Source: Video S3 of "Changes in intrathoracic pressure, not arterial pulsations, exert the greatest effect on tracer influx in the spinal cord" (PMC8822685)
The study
In anaesthetised male Sprague Dawley rats, the authors vary breathing mode, blood pressure or heart rate separately and follow fluorescent tracers infused into the cerebrospinal fluid (CSF) at the cisterna magna, to see how each affects tracer movement around and into the spinal cord.

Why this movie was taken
It is the control recording, from a rat on positive pressure mechanical ventilation; companion movies show spontaneously breathing, hypertensive and tachycardic rats. It is a live two-photon view of the upper thoracic cord surface through a laminectomy window, in one x-y plane. Blue: 1 µm fluorescent microspheres in the CSF. Green: dextran injected into the blood to outline vessels (green channel, fluorescein-dextran). Crosses (+) and dotted lines are overlays marking manually tracked microspheres and their tracks. Single panel; the printed clock runs from 0.80 to 74.48 s, about 0.25 s per distinct frame (the methods state 24 frames per s). Scale bar 50 µm.

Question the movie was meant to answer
How, if at all, do individual microspheres move in the subarachnoid space relative to the blood vessels in a mechanically ventilated rat?

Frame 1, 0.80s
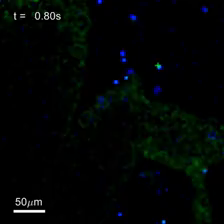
The subarachnoid space over the upper thoracic cord is a thin CSF-filled compartment between arachnoid and pia, crossed by the vessels that supply and drain the cord. CSF here is thought to be pushed by arterial pulsation, which makes it oscillate with the heartbeat, as tracked beads do around mouse brain arteries (PMC6242982), and by breathing, which changes thoracic and epidural venous pressure. Positive pressure ventilation raises thoracic pressure on inspiration, the reverse of spontaneous breathing, so this control asks how fluid moves when the normal inspiratory suction is absent. Microspheres 1 µm across barely diffuse over seconds, so sustained displacement would mostly report flow, while a fixed position would suggest trapping or adhesion.

At the start, the vessels are perfused: plasma dextran outlines a broad vessel giving off a narrower branch, and more faintly another vessel running alongside. Microspheres have already reached this level from the cisterna magna. Several lie singly in the dextran-free spaces, and others gather at the broad vessel's margin or overlap it, probably in CSF above its wall or in its perivascular space rather than in blood. One bead in open CSF is marked for tracking. A single frame cannot show which beads are moving, but frames about 0.04 s apart, kept in short bursts, are fast enough to follow a rat heartbeat.

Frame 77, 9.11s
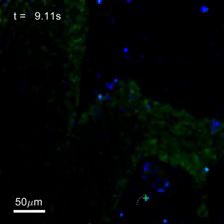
CSF in the open subarachnoid space carries free microspheres at about 1 to 2 mm/s and reverses within about a second, while other beads stay almost fixed, so mobile and retained populations coexist. By 2.75 s two neighbouring beads well clear of the vessels have moved about 50 and 20 µm in one step of 0.04 s, and in the next about 85 and 55 µm more toward the broad vessel. At 3.75 s two beads move 50 to 65 µm roughly the opposite way. Diffusion of a 1 µm bead cannot explain this, and unequal lengths over the same time argue against simple tissue shift and suggest a velocity gradient or different depths. The bead in the pocket beside the branch moves far less from 8.67 to 9.11 s, out and back by no more than about 16 µm per step.

By contrast, two beads in the CSF below the branch point sit within about 5 µm of their starting positions, as does one at the branch point, probably stuck to pia, vessel wall or trabeculae; microspheres are known to adhere in mouse perivascular spaces (PMC6242982). Vessels and attached beads fade and return about every 1.2 s, close to the 50 breaths per minute of ventilated rats in a similar preparation (PMC8547081). Ventilation therefore probably carries the cord through the focal plane, and a vanished bead need not have flowed away.

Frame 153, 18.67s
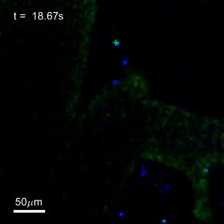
CSF in the pocket beside the branch flows to and fro, carrying neighbouring beads together. At 14.11 s two beads move about 70 and 60 µm away from the branch point in one step of about 0.04 s, and roughly 20 µm more by 14.16 s. At 14.48 s a marked pair moves about 35 µm the other way, nearly in parallel, as does a shorter track at 10.19 s. The pocket is therefore not always slow: its flow ranges from near rest to more than 1 mm/s. A bead near the branch wall advances about 25 µm and doubles back about 16 µm by 10.88 s.

In the open CSF, beads beside the other vessel leave short tracks whose headings differ between 9.72 and 13.56 s, and at 14.32 s two beads move more than 60 µm toward the broad vessel. Reversal in about 0.3 s is too quick for a ventilator breath of about 1.2 s, so the heartbeat is the likelier driver. The cord surface also carries a faster motion, about 4.6 per second, plausible for a rat heart. Net transport cannot be judged from such brief tracks.

The branch-point bead and the two lower ones disappear by 13.56 s and are back near their old positions at 14.48 s, supporting adhesion with cord movement through focus.

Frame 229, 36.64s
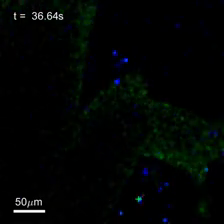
CSF in the pocket beside the branch reverses within a fraction of a second. At 35.35 s a bead moves about 24 µm away from the branch point; by 35.43 s it has gone about 60 µm back toward it, and another step of about 45 µm heads that way at 35.64 s. Steps of about 40 µm toward the branch point also occur at 24.64 and 32.43 s, while the bead marked at 36.64 s has only a short trace of about 10 µm away from it. Turning within about 0.08 s strengthens the case for oscillating flow paced by the heartbeat rather than by a breath of over a second. These tracks cannot exclude slow net drift. In open CSF above the broad vessel, another bead covers about 33 µm obliquely toward that vessel in one step by the printed 28.30 s, which follows 28.00 s and probably means 28.03 s, so near 0.8 mm/s.

Retention is more widespread than I noted: besides the branch-point bead and the lower pair, beads by the broad vessel's tip and in the pocket cluster lie within about 5 µm of their 18.67 s positions. Many fade at 21.76 and 33.67 s, then return, while the branch stays visible, consistent with attached beads and vessels at different depths crossing focus.

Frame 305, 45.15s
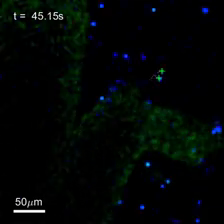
CSF in the open subarachnoid space moves as a coherent stream in brief pulses whose direction changes. At 38.11 s two beads move about 40 to 50 µm away from the broad vessel. At 41.71 s two others run parallel for about 85 µm, away from the neighbouring vessel, in one step of about 0.04 s, or roughly 2 mm/s. At 42.43 s three widely separated beads have nearly parallel tracks of about 35 to 40 µm, again in one step, away from the neighbouring vessel and obliquely toward the broad one. By 45.15 s two beads nearer the broad vessel have only short tracks, at least one of them kinked, as a pulse that slows or turns would produce. A bead in the pocket also moves nearly 60 µm toward the branch point at 43.24 s. Net drift remains unresolved.

Retained beads return again by the vessel tip and in the pocket. At 41.00 s the branch is bright while most beads vanish; by 45.15 s the branch is lost and the pocket's opposite wall and many beads are visible, supporting cord movement through focus.

The branch-point bead and adjacent vessel edge have shifted together by roughly 10 µm, so I should treat my shortest tracks, about 10 µm, as possible tissue motion.

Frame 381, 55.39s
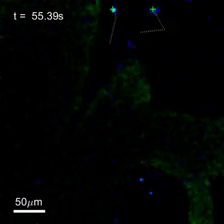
CSF in the open subarachnoid space moves fast and changes direction within single tracks. At 54.28 s one bead travels about 40 µm toward the broad vessel in one step of about 0.04 s, turns back about 20 µm by 54.32 s, and is carried about 30 µm away from the neighbouring vessel by 54.35 s. At 54.47 s two beads move about 65 and 45 µm toward the broad vessel. Between 55.32 and 55.39 s two others leave tracks of about 55 and 75 µm, so they averaged roughly 0.7 to 1 mm/s. One runs along the neighbouring vessel, and the other turns sharply; both end heading away from the broad vessel, against the 42.43 s stream. Turns within about 0.04 s support oscillating or locally deflected flow over steady transport, and are too quick for ventilation alone.

The cord also moves. The branch is absent at 45.15 and 52.47 s but returns at 49.32 and 55.39 s, when two pocket beads reoccupy the same places, as expected of attached beads. Vessel outlines shift by up to about 20 µm over the interval, partly through changing depth, but usually by less than about 10 µm from one frame to the next, so tissue motion cannot explain the long steps.

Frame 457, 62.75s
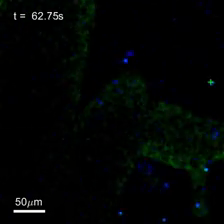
CSF in the open subarachnoid space carries free beads fast and to and fro. Between 56.15 and 56.24 s one bead moves about 35 µm toward the broad vessel and then about 50 µm back. Near 58.4 s another goes about 30 µm and is then swept back roughly 95 µm toward the neighbouring vessel in one step of about 0.04 s, and at the printed 61.70 s, probably 61.07 s, three beads move together about 30 to 65 µm away from that vessel and toward the broad one. Only the 59.84 s track, under 20 µm, could be mostly tissue motion. Neighbouring beads going the same way, and single beads reversing, fit oscillating flow; net drift remains unmeasured.

The cord surface keeps passing through repeatable sections about every 1.2 s, as ventilation would produce. At 56.71, 59.84 and 62.75 s the branch is narrow, with beads at the branch point and on the branch. At 57.75 and 61.20 s those beads are gone, the branch is nearly twice as wide, and the two pocket beads reoccupy their 55.39 s places. At 56.00 and 61.52 s the branch is lost and the pocket's opposite wall appears. The pocket and lower pairs differ in spacing, so they are different attached beads, probably at different depths. The branch's changing width is therefore probably a change of section, not vasomotion.

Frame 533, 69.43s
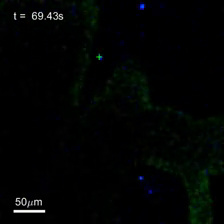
CSF in the open subarachnoid space moves coherently in one direction, then nearly opposite. At the printed 65.70 s, probably 65.07 s because it precedes 65.15 s, two free beads move about 70 and 50 µm in one step of about 0.04 s, both toward the neighbouring vessel and the longer one also toward the broad vessel. About 0.6 s later, at 65.68 s, another pair moves about 30 to 35 µm away from the broad vessel in one step, one after a sharp hook. At 66.76 s two beads move more than 60 µm in near parallel away from the neighbouring vessel. Meanwhile the beads at the branch point and on the branch stay within about 5 µm, so tissue motion cannot explain these tracks. Whole groups reversing strengthens oscillating flow over purely local deflection. At 66.95 s the tracks are shorter, and one turns, as slowing or reversing flow might produce. Net drift is still unmeasured.

By 69.43 s the branch is wide again, its beads have vanished and two pocket beads reappear, consistent with the cord returning to its alternate position. Plasma dextran still outlines both vessels.

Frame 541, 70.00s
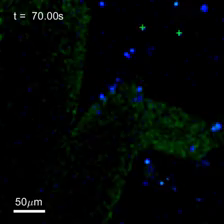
CSF near the broad vessel's tip drives free beads outward into the open subarachnoid space. Between 69.79 and 69.84 s two move along nearly parallel tracks of roughly 50 to 60 µm, about 1.4 mm/s. The cord shifts in this step by less than 20 µm in plane, so tissue motion probably cannot explain these lengths. Beforehand, what is probably one bead beside the neighbouring vessel moved about 17 µm along it into the cleft, between 69.43 and 69.48 s, and was partly back by 69.56 s, while the two pocket beads stayed within about 3 µm. That fits a small local oscillation of CSF at heartbeat pace.

The cord has meanwhile moved to another depth: the branch is lost by 69.79 s and still absent at 70.00 s, while the pocket's opposite wall and many retained beads appear, much as at 45.15 s. Beads at the vessel tip hold within a few µm, suggesting adhesion. The bead pair now marked has no track yet.

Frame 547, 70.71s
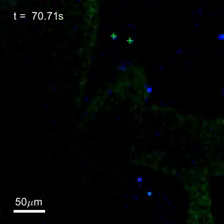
CSF and the cord surface both appear to move with the heartbeat here. The printed 70.40 and 70.70 s fit 70.04 and 70.07 s with dropped zeros. The surface goes from the branch-free section at 70.00 s to one where the broad vessel's lower corner extends further, and is back by 70.20 s with attached beads at the vessel tip and in the pocket within about 5 µm. A cycle near 0.2 s suits a rat heartbeat, though only one is sampled. The wide branch at 70.71 s, after a half-second gap, adds the slower motion expected of ventilation.

Two free beads converge over bent tracks of about 45 and 27 µm, at roughly 600 µm/s, so flow is locally deflected or differs with depth. A later pair moves about 14 µm in parallel away from the neighbouring vessel while the pocket beads barely shift. Net drift remains unresolved.

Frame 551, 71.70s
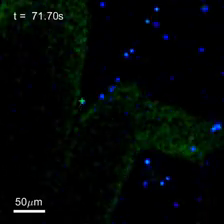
CSF drives two free beads into the cleft between the neighbouring vessel and the broad vessel's tip in one fast pulse, then nearly stops. By 70.76 s they have parallel tracks of roughly 50 and 60 µm, covered in one step of about 0.04 s, so the pulse reached about 1.2 to 1.5 mm/s; by 70.79 s they have moved back only about 3 µm. The remaining pocket bead shifted only about 4 µm, so tissue motion cannot explain it. The abrupt stop and opposite heading to the previous pair's 14 µm movement fit heartbeat-paced pulsation, though no full cycle is sampled.

The cord then returns to its branch-free section. Reading 71.40 and 71.70 s as 71.04 and 71.07 s, this comes about a second after the similar section near 70.00 s, as ventilation would produce. Between these two frames attached pocket beads shift together about 8 µm, so the marked bead's similar displacement of about 11 µm may be largely tissue motion. Net drift remains unmeasured.

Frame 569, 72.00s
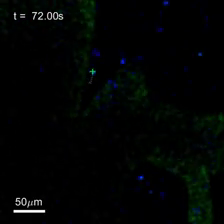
CSF beside the neighbouring vessel moves a free bead out of the cleft in repeated strokes and lets it slip part of the way back. What is probably one bead moves outward about 23 µm by 71.12 s and about 22 µm by 71.51 s, each in one step of about 0.04 s, or roughly 0.5 mm/s, with slower returns between. It moves out again by 71.79 s, back about 13 µm by 71.84 s, then out about 18 µm between 71.87 and 72.00 s while an attached pocket bead shifts only about 4 µm the opposite way. Outward peaks at 71.51, 71.79 and 72.00 s are 0.2 to 0.3 s apart, close to a rat heartbeat. At 71.51 s two beads in open CSF also move about 23 and 35 µm away from the neighbouring vessel, so the outward stroke reaches beyond the cleft.

The cord surface moves from the branch-free section to the wide-branch one, but not smoothly. The branch root starts to emerge at 71.59 s as the attached pocket pair fades; both changes partly reverse at 71.71 s, and by 71.79 s the wide branch is established. A heartbeat excursion riding on a slower ventilatory shift could explain this. The wide section returns a little over a second after 70.71 s, similar to the branch-free repeat, which strengthens ventilation as the slow driver. Net drift remains unmeasured.

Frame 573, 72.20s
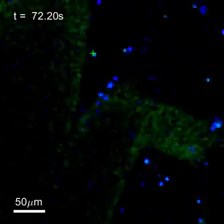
CSF beside the neighbouring vessel reverses within one frame and sends the free bead back into the cleft. Between 72.00 and a printed 72.40 s, which I read as 72.04 s, it returns about 16 µm, roughly undoing its last outward excursion. It then creeps back only 2 to 4 µm by 72.12 s. An attached pocket bead barely shifts during the reversal, so tissue motion cannot explain it. If this is one bead, it went out and back in about 0.17 s, which fits a heartbeat, and it ended with little net displacement. That does not measure net drift elsewhere.

The cord surface then passes from the wide-branch to the branch-free section. At 72.12 s the branch is already interrupted at its root as the pocket's opposite wall emerges; by 72.20 s it is gone, and retained beads reappear along the vessel tip and in the pocket. Constriction would not reveal these other structures. This third branch-free return, about 1.1 s after the last, strengthens ventilation as the slow driver.

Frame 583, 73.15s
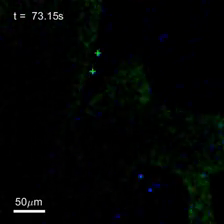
The cord surface makes another brief, heartbeat-like excursion while resting in its branch-free section. Between 72.20 and 72.28 s the broad vessel's lower corner extends, beads at its tip fade and the attached pocket pair shifts about 8 µm. By 72.40 s the section and those beads are back within about 3 µm, much as at 70.00 to 70.20 s. This second cycle near 0.2 s strengthens heartbeat as the fast driver.

CSF moves in step-like pulses at the same time. By 72.35 s a free pocket bead moves about 29 µm toward the branch point, and by 72.43 s a bead beside the neighbouring vessel moves about 33 µm out of the cleft, each in one step, near 0.7 to 0.8 mm/s. Two beads in open CSF then move away from the broad vessel in parallel, about 17 and 25 µm between 72.59 and 72.64 s. Pocket beads shift only a few µm the opposite way in that step, so this is flow. The unequal speeds suggest a velocity gradient or different depths.

By 73.15 s the wide-branch section returns, again a little over a second after the last, supporting ventilation as the slow driver. The longer stay in the branch-free section may be the expiratory pause, but no airway trace confirms it. Net drift remains unmeasured.

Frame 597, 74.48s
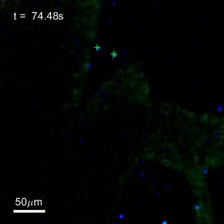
The slow movement of the cord surface completes one clear cycle. The branch narrows and retained beads along it reappear by 73.23 s; it is interrupted from about 73.40 to 73.84 s and widens again by 74.35 s. At 74.48 s it is narrow, and three attached beads lie within about 4 µm of their 73.23 s positions. Over the whole recording this motion repeats steadily every 1.19 s, 50 per minute, matching the ventilation rate reported for similar rats (PMC8547081). A sharp faster rhythm, 4.63 per second or 278 per minute, rides on it and is probably the heartbeat, though below the roughly 330 reported in comparable animals (PMC13403395). The branch stays wide for about 0.45 s of each slow cycle, perhaps the inflated part.

CSF flow is slow now. Two beads beside the neighbouring vessel move about 11 µm in parallel out of the cleft by 73.23 s, but the branch-point bead shifts about 6 µm similarly, so tissue motion explains part of this. Later tracks are equally short.

Overall, free beads repeatedly reverse while attached ones return, favouring pulsatile to-and-fro flow. Beside the neighbouring vessel their speed follows the faster rhythm, typically about 7 µm per frame in its slow part and 30 µm or more in its fast part, and hardly depends on the slow one. Net drift remains unmeasured.

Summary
CSF in the subarachnoid space oscillates around perfused vessels on a cord surface that itself moves. Free microspheres report the flow, while beads probably attached to pia, vessel walls or trabeculae report tissue motion. Within bursts, frames are about 0.04 s apart once dropped zeros in the clock are allowed for, so free beads often reach 1 to 2 mm/s. They move together and reverse: two run toward the broad vessel at 2.79 s and two away from it at 3.75 s; pocket beads leave the branch point at 14.11 s and return toward it at 14.48 s; one bead reverses between 35.35 and 35.43 s; and pairs move coherently by about 85 µm at 41.71 s. From 71.1 to 72.04 s what is probably one bead beside the neighbouring vessel repeatedly strokes out of the cleft and slips back.

The cord surface carries vessels and attached beads through focus, giving wide-branch (69.43, 72.00 s), narrow-branch (0.80, 74.48 s) and branch-free sections (45.15 s). This repeats every 1.19 s, 50 per minute, the rate reported for ventilated rats in a similar preparation (PMC8547081), so ventilation is the likely cause. A second rhythm at 4.63 per second is probably the heartbeat. Bead speed follows this faster rhythm and shows little dependence on ventilation. Arterial pulsation drives similar bead oscillation around mouse brain arteries (PMC6242982) and probably does so here, but no ECG or airway trace confirms it.

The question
The movie largely answers how beads move. Individual beads move mostly in brief to-and-fro pulses, both in open CSF and along or beside vessels, with the fastest movement confined to part of each heartbeat-like cycle. In the pocket, flow toward and away from the branch point falls at different parts of that cycle. Paths are not confined to vessel walls: some cross toward or away from the broad vessel, and others enter and leave the cleft by its tip. Vessel outlines usually shift less than 10 µm between frames, so steps of 30 to 85 µm are flow. Other beads stay by vessels throughout.

Net drift is not settled. Most tracked steps in open CSF, nearly four in five, lead away from the neighbouring vessel, but frames were kept selectively, fewer come from the fast phase, and fast beads leave the plane, so this may be sampling bias. One ventilated rat also cannot show what ventilation changes; the spontaneously breathing and tachycardic companion movies contain to-and-fro tracks too.

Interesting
1. Some beads appear durably retained: the branch-point bead and two below it lie within about 5 µm of their starting places at 74.48 s. Adhesion to leptomeningeal surfaces would make bead counts a poor measure of transport. I am fairly sure of retention, unsure of the substrate. Test with differently coated beads and stained pia or trabeculae.

2. The two rhythms separate: ventilation dominates movement of the cord surface, while free-bead speed follows the faster rhythm. Ventilation may thus displace cord and CSF together without much local stirring, a guess because only one plane is seen. I am fairly sure of the rhythms, less of their sources. Test with fast volumetric imaging and ECG and airway pressure, changing ventilator rate or pausing it.

3. Neighbouring beads can converge (70.07 s) or move in parallel at unequal speeds (2.79, 72.64 s). Vessels and trabeculae may shape local flow and aid mixing, but depth differences could explain this, so my confidence is low. Three-dimensional particle tracking, gated to the heartbeat, would separate them.

